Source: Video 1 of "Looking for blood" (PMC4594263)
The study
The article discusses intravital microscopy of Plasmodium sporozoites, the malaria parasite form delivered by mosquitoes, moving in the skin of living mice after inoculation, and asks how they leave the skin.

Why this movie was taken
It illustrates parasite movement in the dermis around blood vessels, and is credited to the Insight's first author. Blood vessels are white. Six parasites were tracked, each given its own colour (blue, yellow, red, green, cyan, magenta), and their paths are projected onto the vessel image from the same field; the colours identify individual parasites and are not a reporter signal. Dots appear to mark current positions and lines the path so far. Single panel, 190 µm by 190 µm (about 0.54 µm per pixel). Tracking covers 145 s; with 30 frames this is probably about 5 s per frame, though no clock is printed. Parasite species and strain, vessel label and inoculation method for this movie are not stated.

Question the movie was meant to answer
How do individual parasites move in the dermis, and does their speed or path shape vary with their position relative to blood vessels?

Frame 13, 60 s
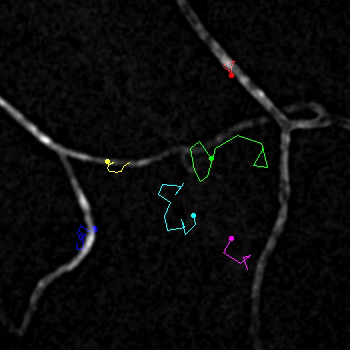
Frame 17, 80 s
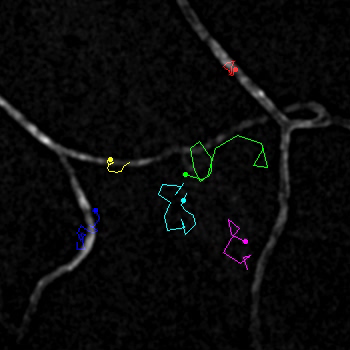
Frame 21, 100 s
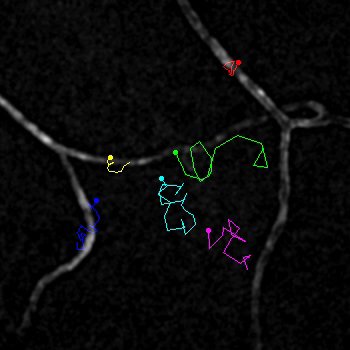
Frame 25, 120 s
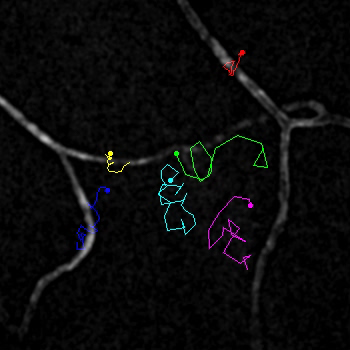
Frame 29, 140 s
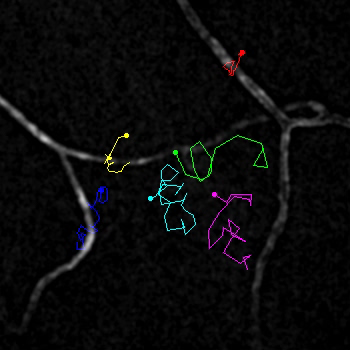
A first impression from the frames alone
The fast parasite rounds the spur tip and arrests in the crotch where spur and capillary meet. Seen: between 50 and 100 s the track starts near one side of the spur base, crosses the capillary, descends on that side, passes a few µm beyond the tip (75-80 s), returns along the other side within about 2-4 µm, and stops about 4-5 µm from the spur-capillary branch point. It therefore traces the outline of the spur and lodges in the corner on the far side. The notes describe a pass beyond the tip and an approach to the capillary, but not this route around the spur. Inference: the vessel or its surrounding matrix may guide a U-turn, and branch corners may trap sporozoites because two walls offer adhesion. A curved cell circling freely near the spur could give the same picture.

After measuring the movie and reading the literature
Malaria parasite loops, then stops beside a capillary
One of six tracked malaria parasites looped beside a short capillary side-branch, turned past its tip and then stayed still against the capillary for the last 45 seconds; one flat track cannot show whether the vessel steered it or trapped it, and ordinary curved gliding could explain the path.

What cannot be tested comes first: the tracks are flat, raw parasite images are missing, and only one of six parasites came within 12 µm of a branch. Neither guidance nor trapping can be decided here.

The green track is real and the vessels drift by less than one pixel. At 50 s the parasite is on the transverse capillary, 2.8 µm from the base of a short spur. It crosses the capillary in projection, swings back, descends, passes 7.3 then 3.9 µm from the spur tip, climbs the far side at 2.3-3.3 µm and stops at 100 s. It stays within one pixel until 145 s, 5.3-5.8 µm from the branch and 1.2-2.0 µm from the capillary axis.

The claim that it traces the spur's outline is half right. The descent runs about 10 µm away; the close near-side pass was an earlier ascent. The figure drawn is an 11 by 21 µm ellipse beside the spur and then a wider arc, turning clockwise through 365°.

Sporozoites are curved and loop anyway. Green made a full opposite turn earlier, at least 9 µm from the spur. Six other loops stay more than 5 µm from every visible vessel, although only two are free of ambiguous near-reversals. Rotated and shifted copies of the path lie equally close to vessels in 14-32% of cases, and the end point lies equally close to the branch in 9%. Against this reading, the four far-side frames run parallel to the spur more evenly than rotated copies (p = 0.02-0.05; joint with closeness 0.002-0.005), in a window picked after the fact. Local wall-following on that side therefore remains possible.

Corner trapping is weaker. Of two visits near a branch, one stopped. Of two long pauses, one was at a branch; yellow's was 26 µm from one. A held last dot is less likely, given one-pixel changes after the stop. The spur's bright tip and a faint neighbouring limb suggest it may turn in depth, though the limb barely exceeds background.

The source article plots this track in Figure 1 as avascular and fast and does not mention the stop or spur; its other image was also opened. The nearest paper, by the same authors in 2023, reports low-motility stretches on vessels and invasion sites often near branches, but no branch-distance difference between clustered and scattered sites. Hopp et al. describe constrained circling at vessels and Hellmann et al. circling around pillars.

Verdict: a correctly seen stop near a branch, an overstated route, an untested cause, and one example of known behaviour.

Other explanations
1. Contact guidance round the spur, then trapping by two walls (first reader): about 15% for the whole chain. For: the even far-side run and the stop 5-6 µm from the branch. Against: the near side is 10 µm away; the path crosses the capillary in projection, so the wall was no barrier there; the stop is nearer the capillary than the spur; 1 of 2 branch visits did not stop and 1 of 2 pauses was not at a branch. Guidance along the far side alone, without trapping, is more likely than the whole chain (about 25%, overlapping).

2. Arrest at a particular vessel site near the branch, such as a pericyte or pre-invasion site: about 30%, a refinement that overlaps with the best explanation. For: clustered invasions go with pericytes, which sit at branches and elsewhere. Against: no pericyte label and no entry seen.

3. Held last dot after the parasite left focus, entered the vessel or was lost: about 10%. For: identical pixel in frames 26-30. Against: 1 px changes in frames 22-26, and magenta is not drawn before its track begins. Raw parasite images are absent, so it cannot be excluded for the last 20 s.

4. The spur is not a blind end but turns in depth or forms a dim loop. For: the tip is its brightest part (about 50 against 38 grey levels) and a faint limb lies to its right; odd and even frames both give 12.9, exceeded by 0.7% of background patches. Against: the patch was chosen by eye, and its smoothed peak (about 18) only equals the field background maximum (18.3). Open.

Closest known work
Nearest: PMC10205706 (Formaglio et al. 2023; opened in sections; its figures and movies not viewed). Same first and last authors. Same: fast search alternating with low-motility stretches on vessels; invasion sites often near branch points, but with no difference in branch distance between clustered and non-clustered sites (P = 0.63); clusters go with pericytes. Different: it scores invasion sites, not stops or routes round vessel offshoots. Left as new: one example of a loop past a spur followed by a stop near its base.

- PMC4594146 (Hopp et al. 2015; opened in passages). Same: slower, confined circling at vessels, and curvature matched to capillaries. Different: no branch-point analysis in the passages read.
- PMC3116815 (Hellmann et al. 2011; opened in passages). Same: circling around 10 µm pillars, about half circling on plain glass, stop phases scored. Different: artificial pillars.
- PMC8033530 (opened in passages): circling around CD31 vessels in other species; no corner arrest in the passages read.
- PMC12606807 (review; opened in passages): no branch-corner trapping in the passages read.

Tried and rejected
- Drift as the cause of the apparent stop: at most 0.75 px, rejected.
- Duplicated frames: background differs by about 4.2 grey levels in each sampled pair, rejected.
- Whole-overlay freeze: other parasites move in frames 21-30, rejected.
- Vessel-hugging of the whole path: not significant. Evenness of the far-side stretch alone: p = 0.02-0.05, joint 0.002-0.005, post hoc; kept as evidence against my reading.
- Branch enrichment: areas within 5.8 µm of hand-picked branch points are 8.5% of the near-vessel area. With 1 of 2 pauses there, no test is possible.
- Free loops as a clean control: narrowed from six to two after checking for near-reversals.
- Complete capillary loop instead of a spur: left open.

